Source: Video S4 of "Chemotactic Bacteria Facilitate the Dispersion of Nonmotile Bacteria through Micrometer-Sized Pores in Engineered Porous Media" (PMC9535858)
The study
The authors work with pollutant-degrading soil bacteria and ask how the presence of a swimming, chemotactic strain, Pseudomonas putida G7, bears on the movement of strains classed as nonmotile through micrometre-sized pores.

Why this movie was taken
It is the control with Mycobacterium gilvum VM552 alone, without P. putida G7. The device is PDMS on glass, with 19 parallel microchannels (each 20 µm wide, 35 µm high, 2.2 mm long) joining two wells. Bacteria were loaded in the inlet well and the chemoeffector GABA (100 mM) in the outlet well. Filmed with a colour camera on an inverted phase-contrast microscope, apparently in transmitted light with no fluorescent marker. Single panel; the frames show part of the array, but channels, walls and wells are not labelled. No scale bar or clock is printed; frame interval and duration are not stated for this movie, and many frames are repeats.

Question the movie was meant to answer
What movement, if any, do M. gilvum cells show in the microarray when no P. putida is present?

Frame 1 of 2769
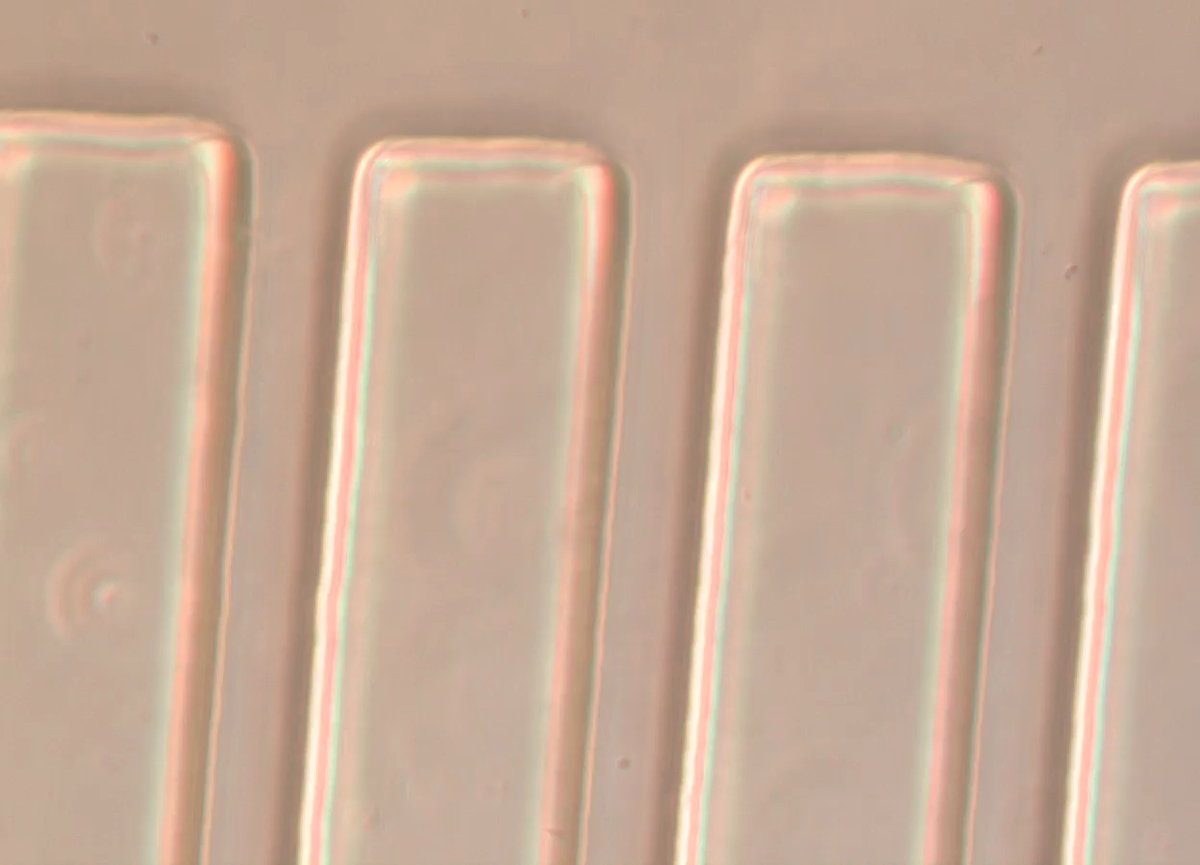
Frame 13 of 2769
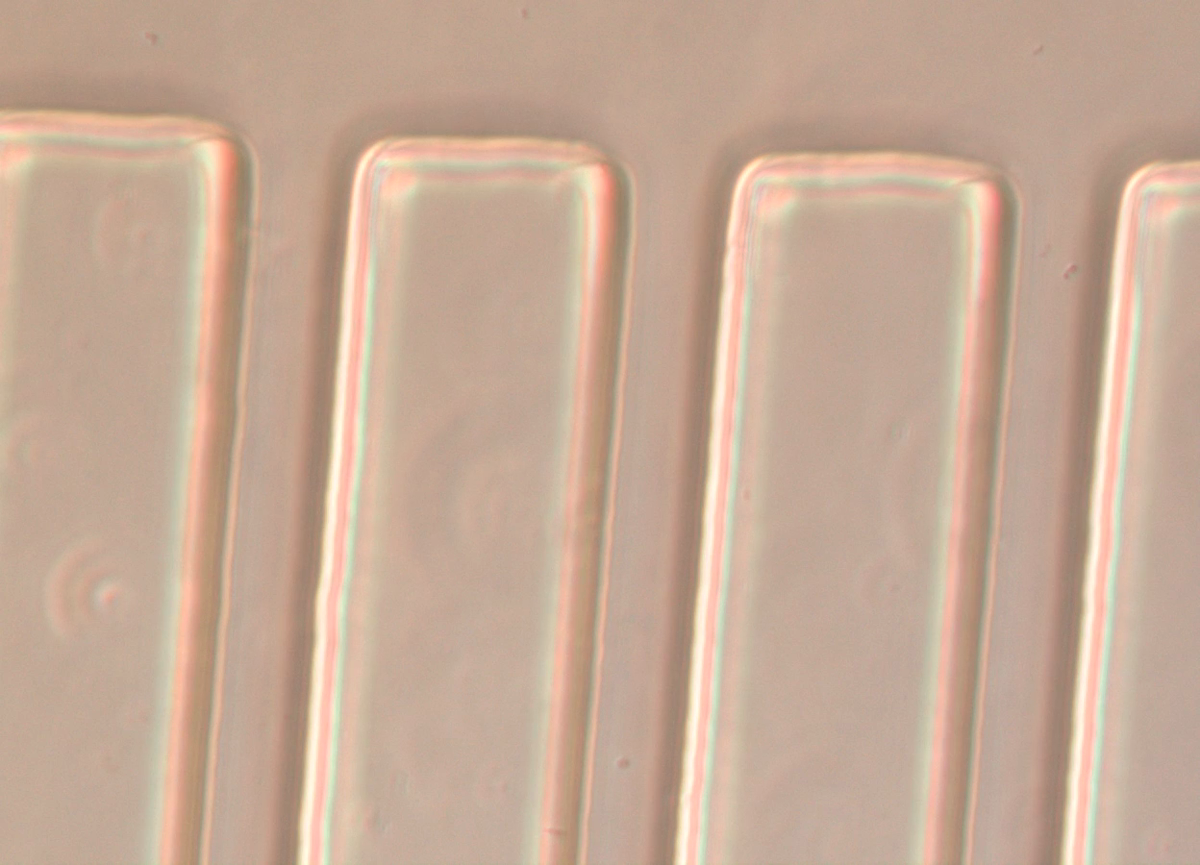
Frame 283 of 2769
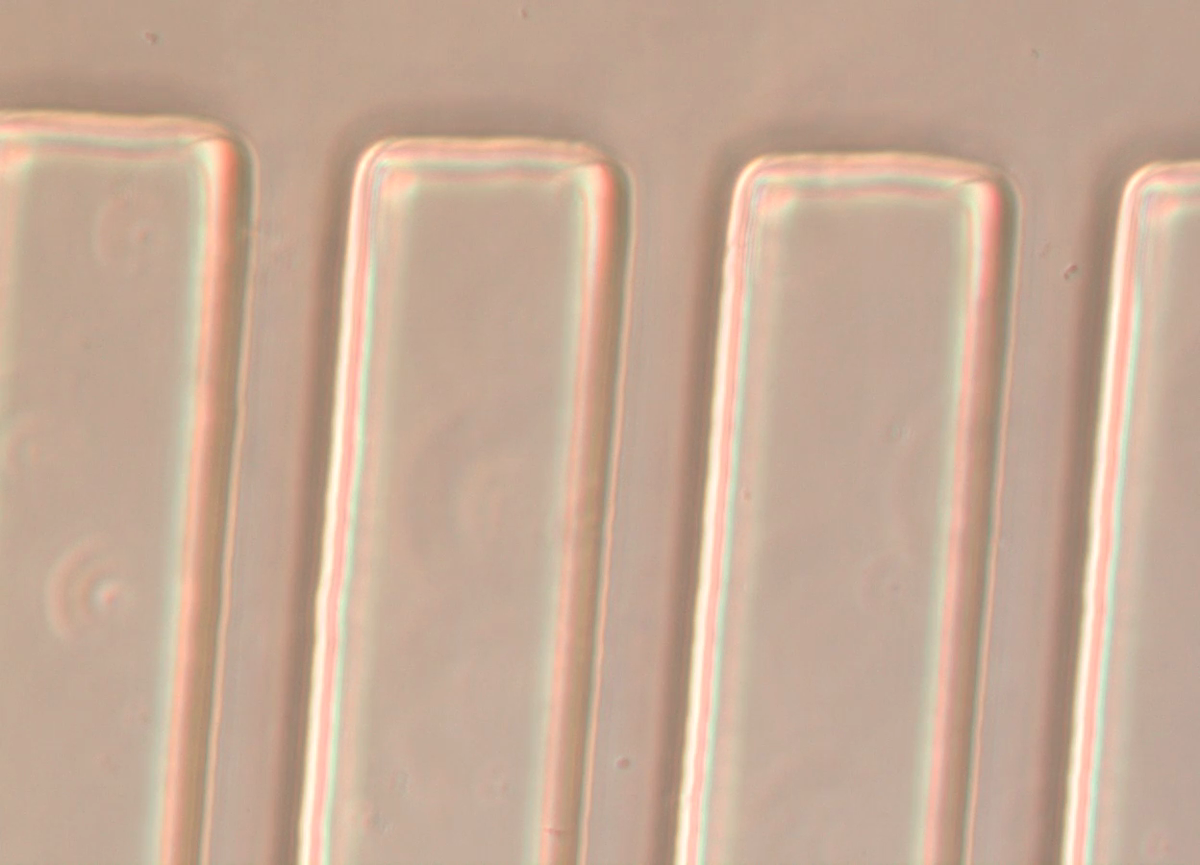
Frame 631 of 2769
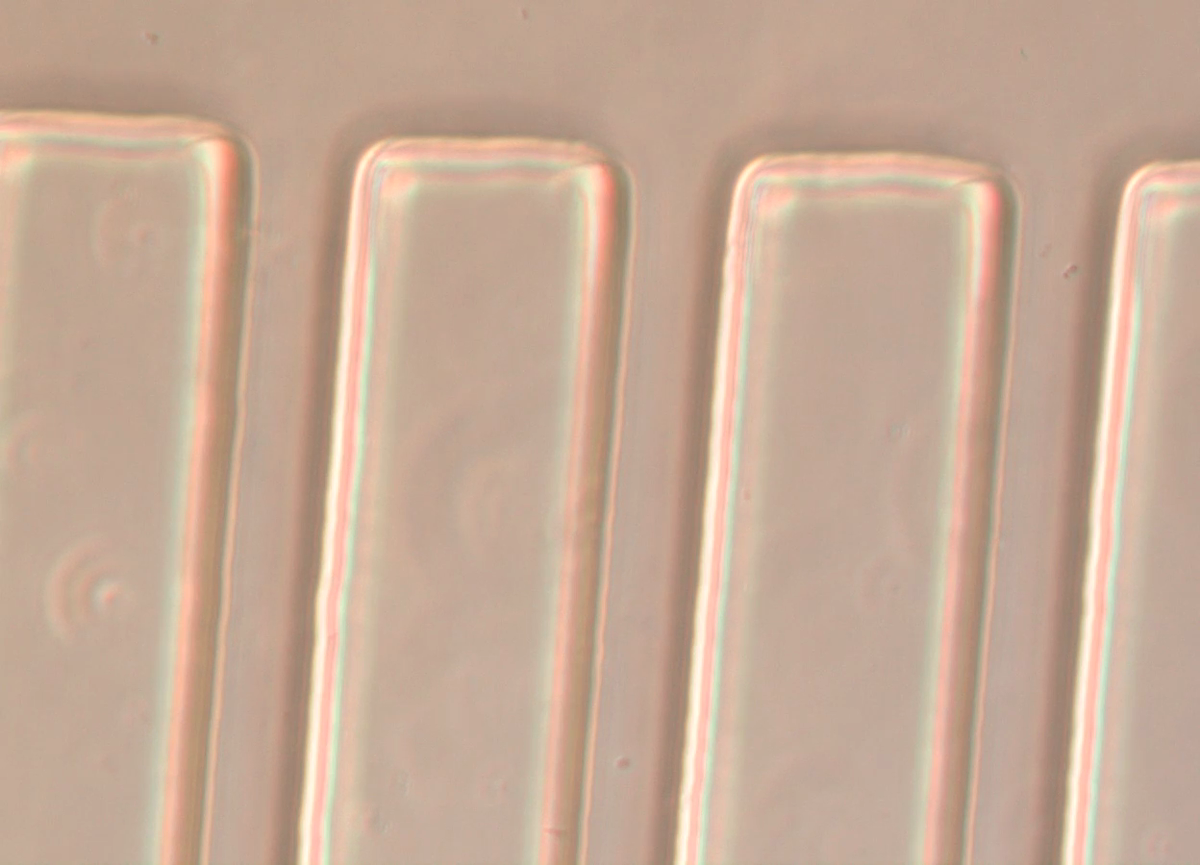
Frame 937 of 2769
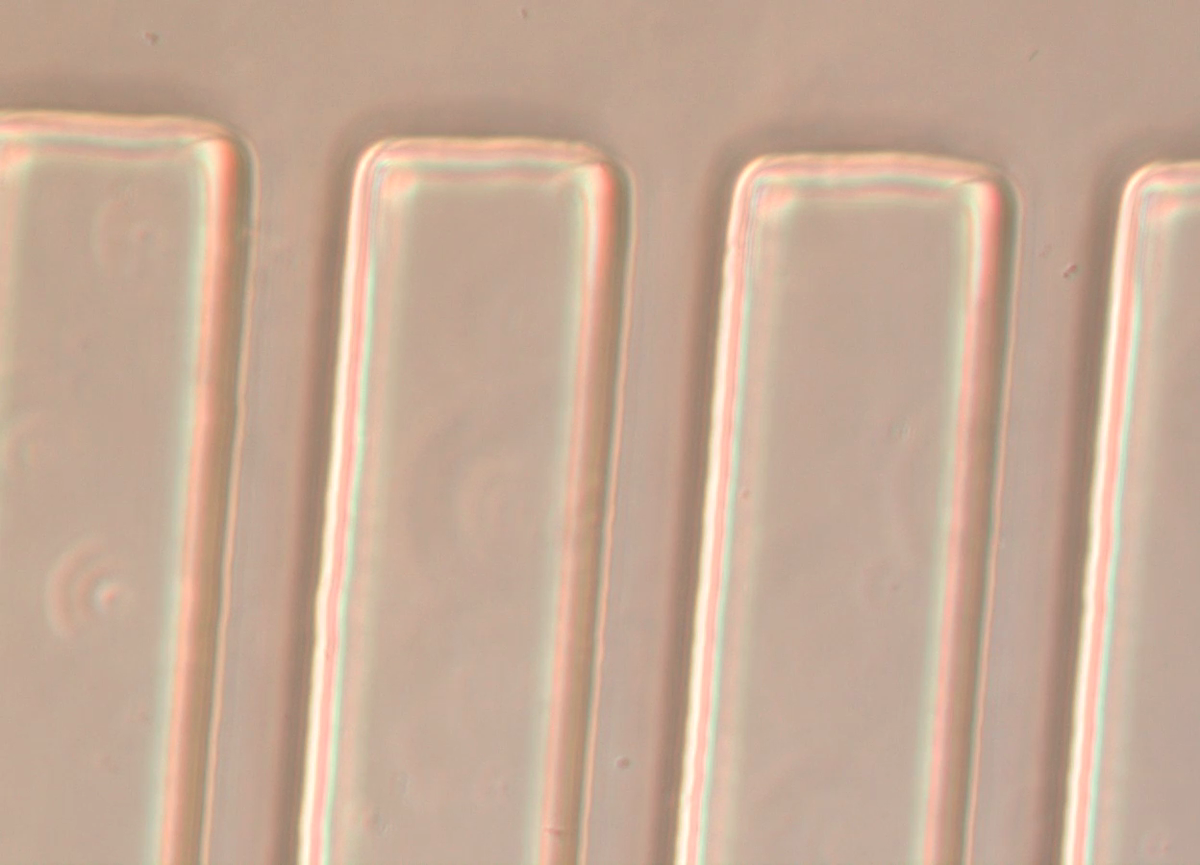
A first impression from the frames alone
The drift is probably large enough to confound the control, and its sign relative to GABA decides how. Seen in the frames: loose bodies move only toward and down the pores. By my notes the mid-pore spot covers about 17 µm in roughly 640 frames, and the wall body about 35 µm over the movie. Inference: the rod's Brownian steps (about 2 to 3 µm per 270 to 350 frames) can serve as a rough clock. A micrometre-sized cell usually diffuses at a few tenths of a µm²/s, so the frames would be spaced at about ordinary video rate. The mid-pore stream would then run at somewhat under 1 µm/s and could cross a 2.2 mm pore in about an hour, far sooner than diffusion. If this is the inlet side, flow alone could deliver nonmotile cells. If it is the outlet side, flow opposes entry, so empty pores would partly reflect a counter-current that a swimmer at tens of µm/s could beat. Either way, the near-empty pores do not measure nonmotility alone.

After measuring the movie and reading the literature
Slow one-way drift in a "Brownian only" control
In the control film without swimming bacteria, all four loose bodies that could be followed drifted from the bacteria well toward or down a pore, the two inside a pore faster than random jiggling allows, so a slow liquid flow may be present that the paper does not mention.

Limits first: no bead, well-swap, levelling or outlet-end test exists, S4's frame rate is inferred, and the in-pore evidence is two bodies in one of three visible pores. What follows shows a drift; flow is an inference.

Video S4 is the swimmer-free control, Mycobacterium gilvum at the pore mouths with GABA in the far well. The paper calls its cells Brownian and minimally diffusing. All four free bodies that could be followed moved net toward or down the pores, while five of five fixed marks stayed within 0.05 µm. A wall body moved 26 µm in 2360 frames and a faint mid-pore spot 11 µm in 535. The well rod supplies a Brownian clock, about 0.0029 µm² per frame. Two of three tested bodies exceed it by more than 6 standard deviations; the rod does so by only 2.5. The reader's distances were too large by about a third.

The clock can be narrowed. An hour-long film would need a rod of 100 µm radius; 35 frames per second gives about 2 µm. Methods state 35 fps for tracking videos, and S3 matches Fig. 3's time stamps at that rate by eye. Drift is then 0.4-0.7 µm/s, crossing a pore in 50-100 minutes where diffusion covers 38 µm in two hours. Fig. 4 labels this end the inlet, so flow here would deliver cells, not oppose entry. A level difference of 4-7 µm would suffice; water loss through PDMS could also drive it.

Does it matter for cotransport? S3 nonswimmers drift the same way in 52 of 53 longer track segments at about 1 µm/s, in both pores; bulk S1 shows no common drift. S4's in-pore drift is roughly 35-65% of the published 1.1 µm/s. But the S3 evidence is divided: downward swimmers were no faster than upward ones, which flow predicts; 9 of 64 shorter segments went up; some bodies stalled. Swimmer pushing is not excluded and may dominate. The bioreactor and no-attractant controls are separate evidence. Nor does flow at this speed explain the outlet counts: it carries 0.03-0.1 µL in two hours against 2.4% and 11.4% of 100 µL.

So the drift and its sign are supported; that it confounds the control is plausible and untested. Fig. 4's two displaced cells also point toward the outlet, but the text reports no flow. Residual flow in such chips is a known hazard; this is one more case of it.

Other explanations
1. Brownian motion only (paper's reading): poor for the wall and mid-pore bodies, adequate for the rod; ~5%. 
2. Water loss through PDMS pulling liquid in at both ends: my rough estimate up to ~0.1-0.2 µm/s; a rival driver within 'flow', ~20%; untested (needs outlet end).
3. Diffusiophoresis in GABA: my estimate ~0.005 µm/s for a neutral solute; ionic gradients from the two suspensions not estimated; ~10%.
4. Sliding on a tilted slide: estimate ~0.02 µm/s; ~5%; untested.
5. Active surface motion of M. gilvum: ~3%; untested.
6. Other or unknown: the remainder.
7. Stage drift or codec: excluded by 5 of 5 fixed marks.
For S3 only: pushing and dragging by P. putida, the authors' account, is not excluded and may be the larger cause.

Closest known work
Nearest opened: PMC11393045 (passages), a bacterial chemotaxis chip protocol that levels reservoirs to eliminate 'residual hydrostatic-driven flows'. Same: the hazard is known. Different: pressure-controlled device, no cargo or cotransport claim. 
PMC9535858 (source, opened): same film; calls the motion Brownian.
What is left as new: only that one particular control film shows such a drift, with a direction and an estimated speed.
Not opened, abstracts only: PMC10365836 (multiplexed chemotaxis); PMC9599855 (PDMS pervaporation); PMC9933534, PMC12893296 (diffusiophoresis); PMC8397704, PMC9849799 (hitchhiking by attachment). No re-examination of this assay found in PMC title/abstract searches.

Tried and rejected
Rejected: stage drift/codec; S4 as the 1 h time-lapse; 'outlet side, flow opposing entry' (Fig. 4); common drift in S1 (mean 0.010, -0.001 px/frame, sd 0.15, 99 tracks; pooled strains). Failed: clock from repeated frames, none seen in every-5th-frame sample; automated left-well track, redone with block means.
Measurements against flow in S3: swimmer speeds show no up/down difference; short nonswimming tracks (3-6 s) are mixed, 49 down, 9 up, 6 still of 64; segment speeds in >6 s tracks range -0.51 to 2.05 µm/s; 10 s segment speeds of two bodies vary 0.78-1.34 µm/s although R² is 0.995-0.999, and a high R² is easy for any monotonic track. Track segments are fragments, not unique bodies; one S3 registration block shifted 0.45 px. S3 scale was taken from Fig. 3's 74.1 µm, so ~1.0 µm/s is not independent; about 0.9 if pore spacing equals S4's. Gravity-driven exchange by GABA density: rough estimate ~0.005 µm/s.

